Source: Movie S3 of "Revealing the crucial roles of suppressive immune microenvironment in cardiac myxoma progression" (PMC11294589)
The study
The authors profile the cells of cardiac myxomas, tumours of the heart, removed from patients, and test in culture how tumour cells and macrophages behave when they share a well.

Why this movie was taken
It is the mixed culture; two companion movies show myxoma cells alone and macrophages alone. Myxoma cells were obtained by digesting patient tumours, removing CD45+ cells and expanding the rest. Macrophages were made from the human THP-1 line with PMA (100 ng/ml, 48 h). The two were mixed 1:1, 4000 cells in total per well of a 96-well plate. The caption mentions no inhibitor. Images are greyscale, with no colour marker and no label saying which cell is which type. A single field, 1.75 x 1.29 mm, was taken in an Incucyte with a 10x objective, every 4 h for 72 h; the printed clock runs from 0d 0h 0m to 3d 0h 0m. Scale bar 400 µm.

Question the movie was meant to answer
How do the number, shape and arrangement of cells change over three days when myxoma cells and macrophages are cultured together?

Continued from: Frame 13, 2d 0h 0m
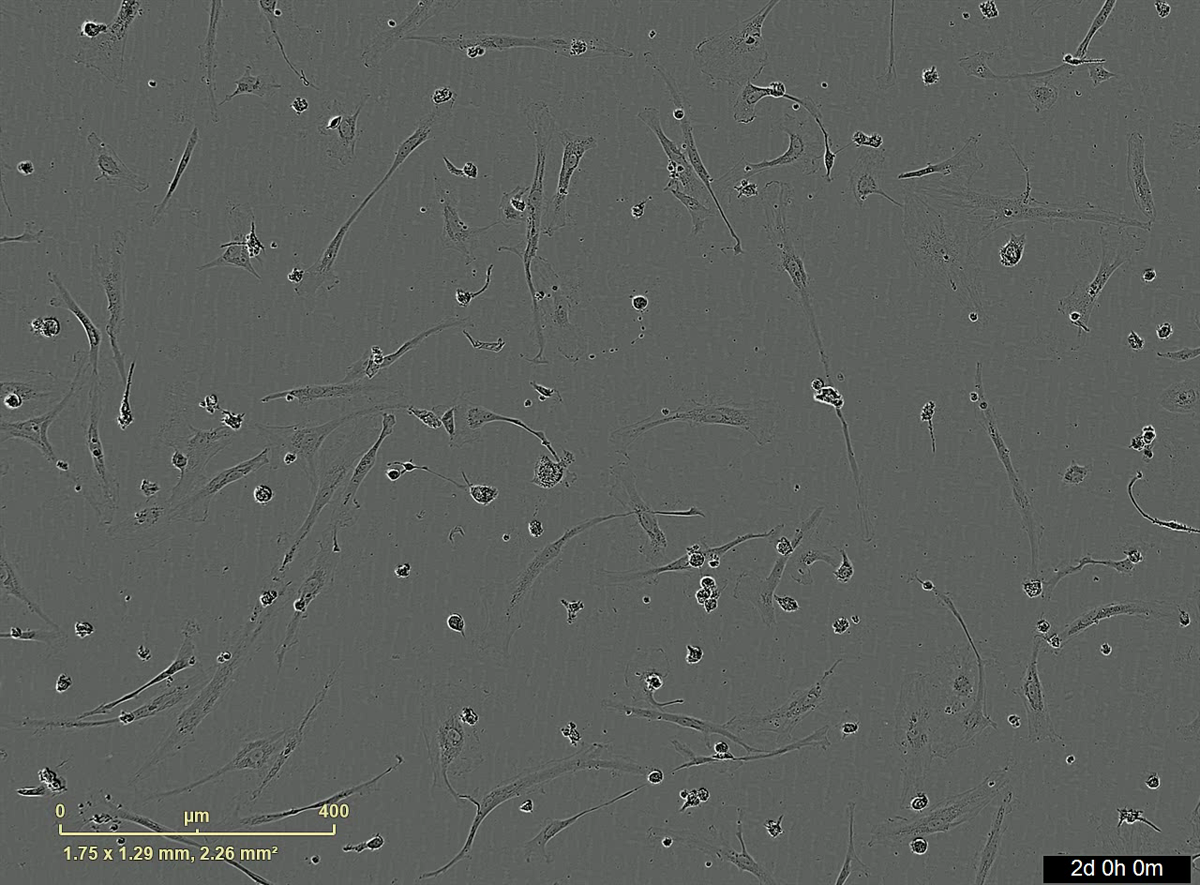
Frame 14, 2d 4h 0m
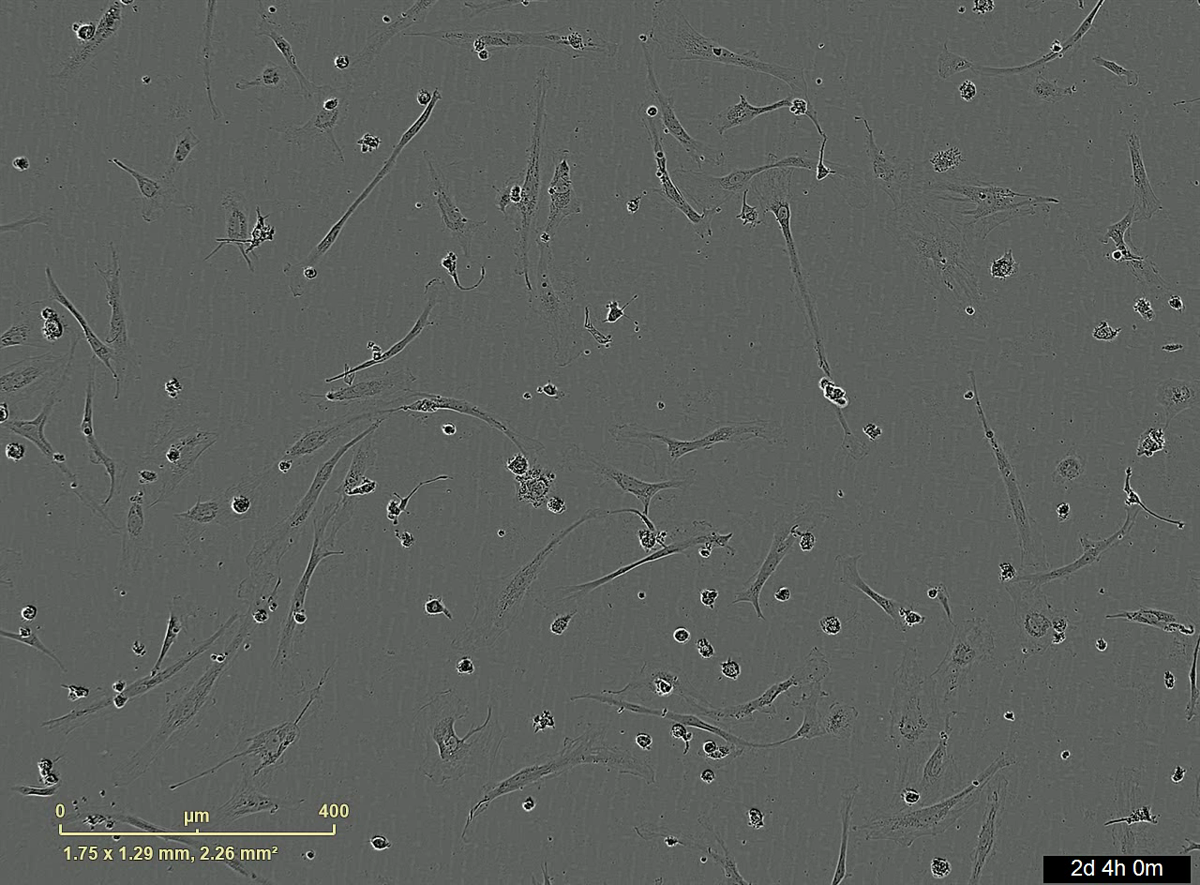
The presumed myxoma cells are mainly pulling in trailing processes and letting go of neighbours. Right of mid-field, the process below the lumpy clump has shortened from about 220 to 80 µm while the spindle body above has moved the other way. If these are one cell, rear release is catching up with its front; separate cells retracting would look similar. Near the bottom, a broad cell has parted from a long curved neighbour, whose own tail has also shortened. Elsewhere extension continues: at the top, a broad cell has probably become a spindle of nearly 200 µm.

The clump stayed put through that retraction, so it is probably held by the substrate or the remaining spindle. Compact cells with processes keep reshaping: left of mid-field, a thread that joined two of them is gone, and one now carries a curved process of about 80 µm. In mid-field, the round cell that ended the beaded thread has probably moved about 40 µm and grown spikes, which favours a living macrophage over a dying one. The granular body remains ragged beside a neighbour's tip, without visible engulfment. Spread-cell number shows no clear rise.

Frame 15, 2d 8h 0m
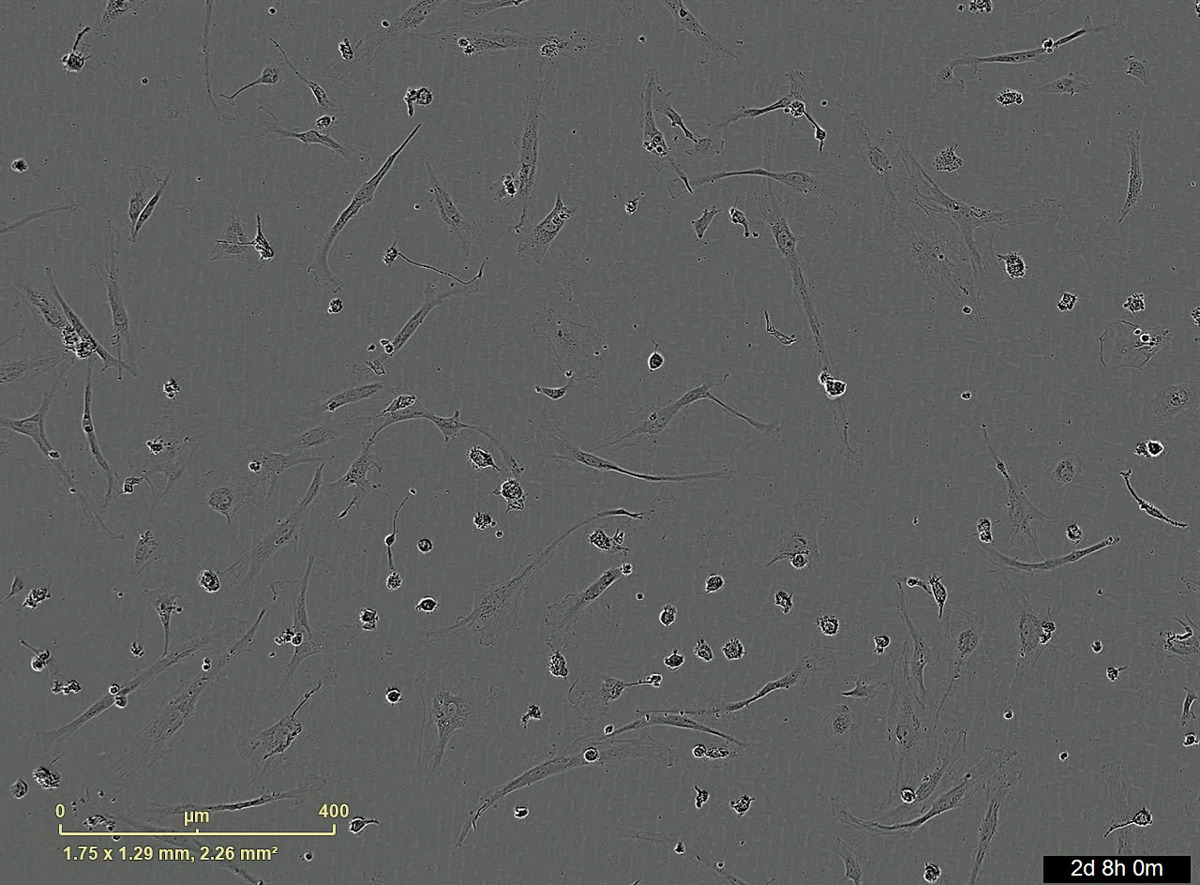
The presumed myxoma cells are still trading length between neighbours. In mid-field, a branched cell of about 140 µm has probably stretched to about 280 µm. A spindle just below it has probably shortened from about 250 to 130 µm and opened a broad lamella at one end. Protrusion and rear release therefore still look local and out of phase.

In the upper left, a long spindle has shortened from about 350 to 270 µm, leaving its upper-tip round cell behind and losing overlap with one near its lower end. Those contacts did not survive contraction.

Some compact cells are clearly mobile. Nearby, one has probably moved about 90 µm with its process tip nearly fixed, drawing out a long tail as a crawling macrophage would. Another is now bipolar, spanning about 125 µm.

The granular body now looks smaller and rounder, and its companions have separated. This could be a loosening cluster or further breakdown; engulfment is not visible. Spread-cell number shows no clear rise.

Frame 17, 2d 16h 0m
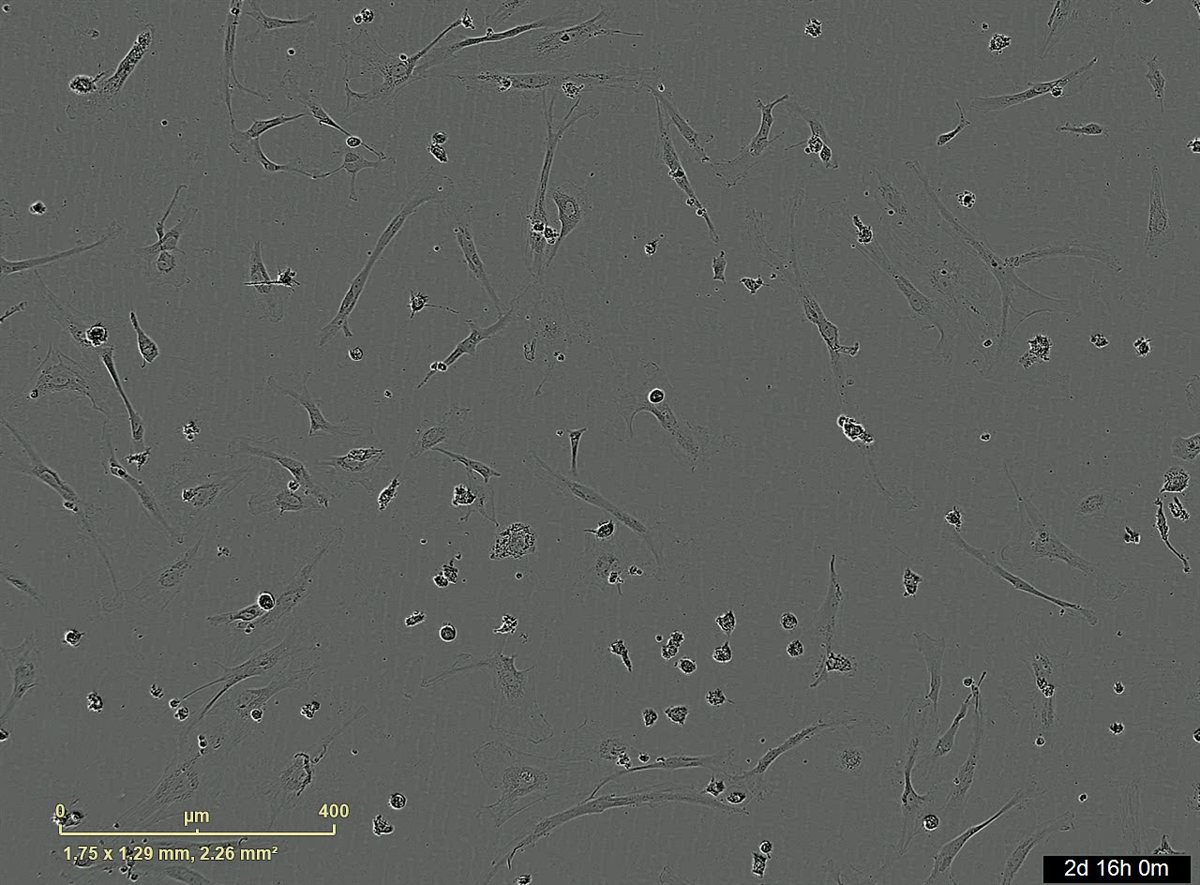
The presumed myxoma cells are still redirecting their protrusions. In mid-field, the cell with the very long process retracts from about 340 to 200 µm by 2d 12h and below 150 µm by 16h, while its body stays put relative to round neighbours and a process persists on the opposite side. It is probably switching fronts. Just above it, a spindle shortens from about 250 to 190 µm, then recovers that length along a steeper axis, so contraction can be a step in turning.

The branched cell above also contracts, then meets a round cell, mostly through its own movement. This contact could be attraction or chance.

What is probably the same granular body has widened to about 65 µm by 12h and stayed so. That weakens my reading of progressive shrinkage, but spreading, vacuolation and breakdown all remain possible.

Round cells across the field shift together by about 65 µm after 12h, so that displacement, and cells appearing at the top, are not migration or growth. Spread-cell number shows no clear rise.

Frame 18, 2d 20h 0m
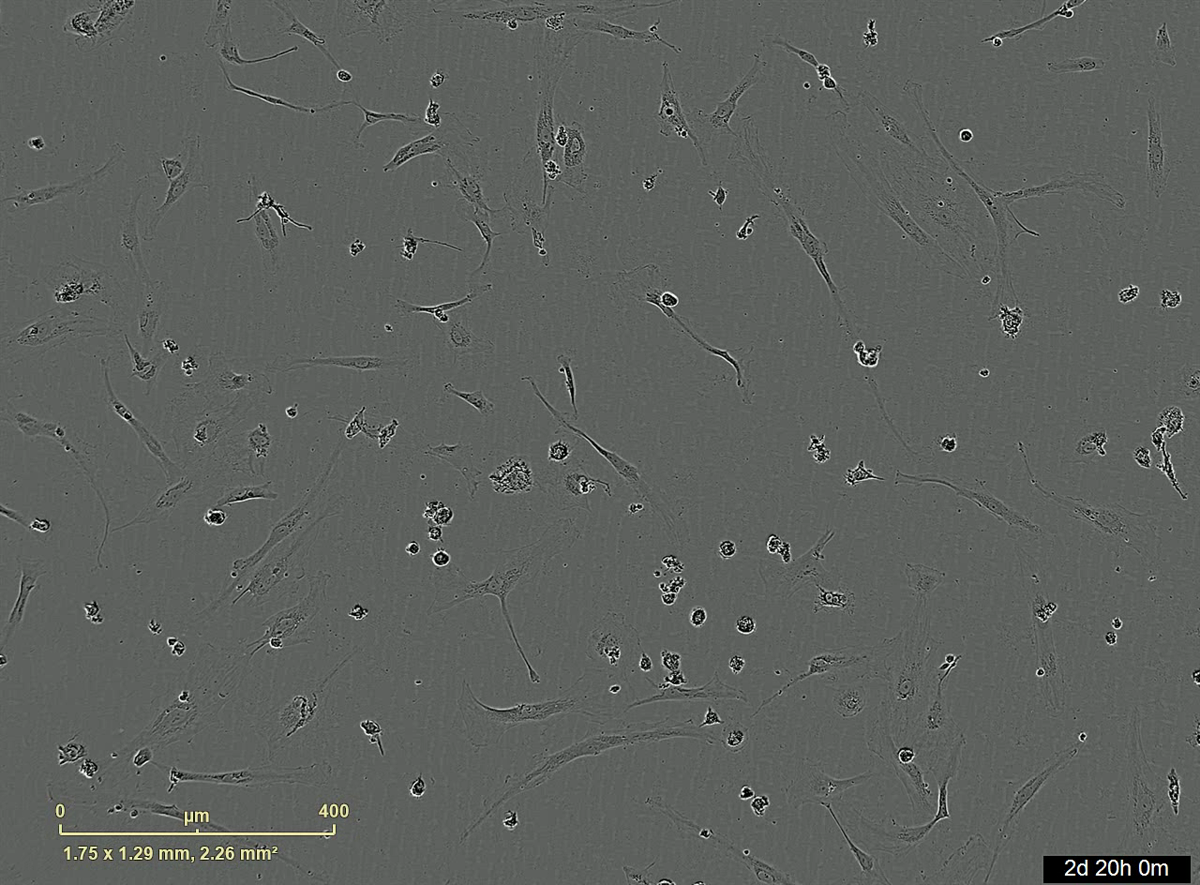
The presumed myxoma cells are still crawling by drawing out long, thin processes. In mid-field, a broad cell has narrowed from a body of about 150 µm into a spindle of over 200 µm, keeping a faint lamella at its upper end. Its round cell has moved about 50 µm relative to nearby round cells, the same way as the spindle's upper body. This supports physical attachment, though not signalling. Just below, a spindle stretches from about 255 to 330 µm. Farther down, a branched cell loses its thin sideways process and now has one of about 140 µm at a new angle, perhaps a trailing tail.

In the upper left, a spiky compact cell over a tumour cell now shows several branched arms, favouring a probing macrophage. The granular body is little changed.

The whole field has shifted about 95 µm, so cells lost at the top and entering below do not mean death or growth. Spread-cell number shows no clear rise.

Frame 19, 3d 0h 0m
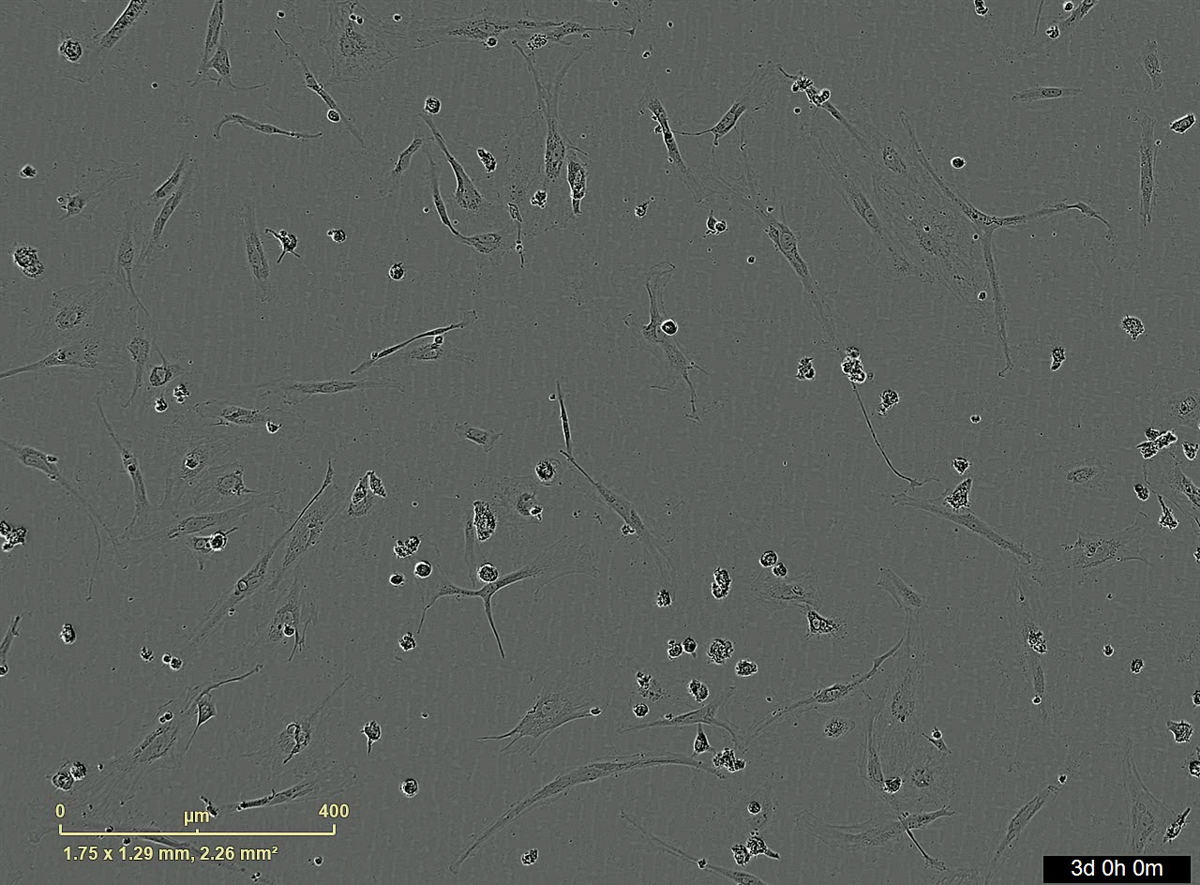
The presumed myxoma cells end the three days still crawling as a loose, unaligned population. In mid-field, the spindle of about 330 µm has pulled back to roughly 230 µm, its upper tip now meeting a short spindle's end; retraction may have halted there or simply been sampled there. Just above, the cell carrying a round cell re-broadens beneath it, so that contact outlasts another shape change. The branched cell's tail shortens to about 100 µm.

In the upper left, the spiky compact cell has probably crawled about 50 µm off the tumour cell and pulled in its arms. Nearby, another has probably lost its process and rounded, so spikes are also a reversible state. The granular body has probably narrowed to about 30 by 60 µm; similar granular cells occur among macrophages cultured alone, so a vacuolated macrophage is as plausible as a cluster or debris.

After discounting a field shift of about 40 µm, spread-cell number shows no clear rise: remodelling dominates over growth. Myxoma cells alone also show no clear rise by this time, but more of them look short and broad, so macrophages may help keep cells long; different wells and plating could also explain it.

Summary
Presumed myxoma cells, with no label to confirm them, crawl as single mesenchymal-like cells that protrude, stretch and later release their rear, probably through actin protrusion and myosin contraction. Many began broad and flat at 0 h, narrowed into spindles within 4 h, and some spanned over 200 µm by 12 h. From 1d 8h to 1d 12h one probably stretched from over 350 to about 400 µm and touched a neighbour. Chains then formed and broke, and spindles reopened into fans (1d 16h). Neighbours extended and retracted out of phase, favouring local control of shape. Into the third day they kept redirecting protrusions (2d 8h to 2d 16h) and ended unaligned.

Compact cells, probably mostly macrophages, started round. A few had short spikes by 20 h, more had branched spikes by 1d 8h, and several had long processes by 2d 0h. Some probably crawled, and at least one probably rounded again by 3d 0h. Some stayed on spindles for many hours while other contacts broke.

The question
This movie answers it partly. Shape changed most: presumed myxoma cells went from broad to long, reversible spindles (0d 0h against 1d 8h), and more compact cells became spiky or branched. Arrangement became a shifting set of contacts and short chains without lasting network or common alignment (1d 20h, 2d 8h, 3d 0h). Spread-cell number showed no clear rise (very roughly 85 at both ends) and no division was caught, though brief mitoses could fall between 4 h samples, and deaths could offset divisions. Compact cells were not counted reliably because of clumps, debris and late field shifts.

The single-culture movies narrow the reading. Myxoma cells alone also narrow within 4 h and show no clear rise, and macrophages alone also grow processes, so none of these needs the other type. By 3d 0h myxoma cells alone look shorter and broader, with fewer over 200 µm (about five against about twelve by rough eye count). This hints at sustained elongation in the mix but is one field per condition. Some macrophages alone reach about 300 µm by then, so a few long thin cells in the mix could be macrophages. Cell-type labels and replicate wells are needed.

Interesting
1. Round cells stayed on one top-edge spindle from 20 h to 3d 0h, about 52 h, while their spacing fell from about 170 to 70 µm, and another moved with its spindle (2d 16h to 2d 20h). This suggests selective adhesion. Confidence is moderate for attachment, low for cell identity or signalling. Test with membrane dyes, imaging every 5 min and integrin or ICAM-1 blockade.

2. Presumed myxoma cells repeatedly changed length by 100 µm or more, out of phase with neighbours. Slow rear release may store traction and aid turning. Confidence is high for the shape changes, low for the mechanism. Test with paxillin and myosin imaging, traction microscopy and ROCK inhibition, with and without macrophages.

3. A beaded thread linked a round cell to a flat cell (1d 16h to 1d 20h), then was reduced to remnants by 2d 0h. It could be an apoptotic protrusion, which dying THP-1 cells can make (PMC4490561), a retraction fibre or a tether. What is probably the same round cell carried spikes at 2d 4h, which weakens the dying-cell reading. Confidence is low. Test with annexin V, caspase reporter, lineage dyes and caspase inhibition.

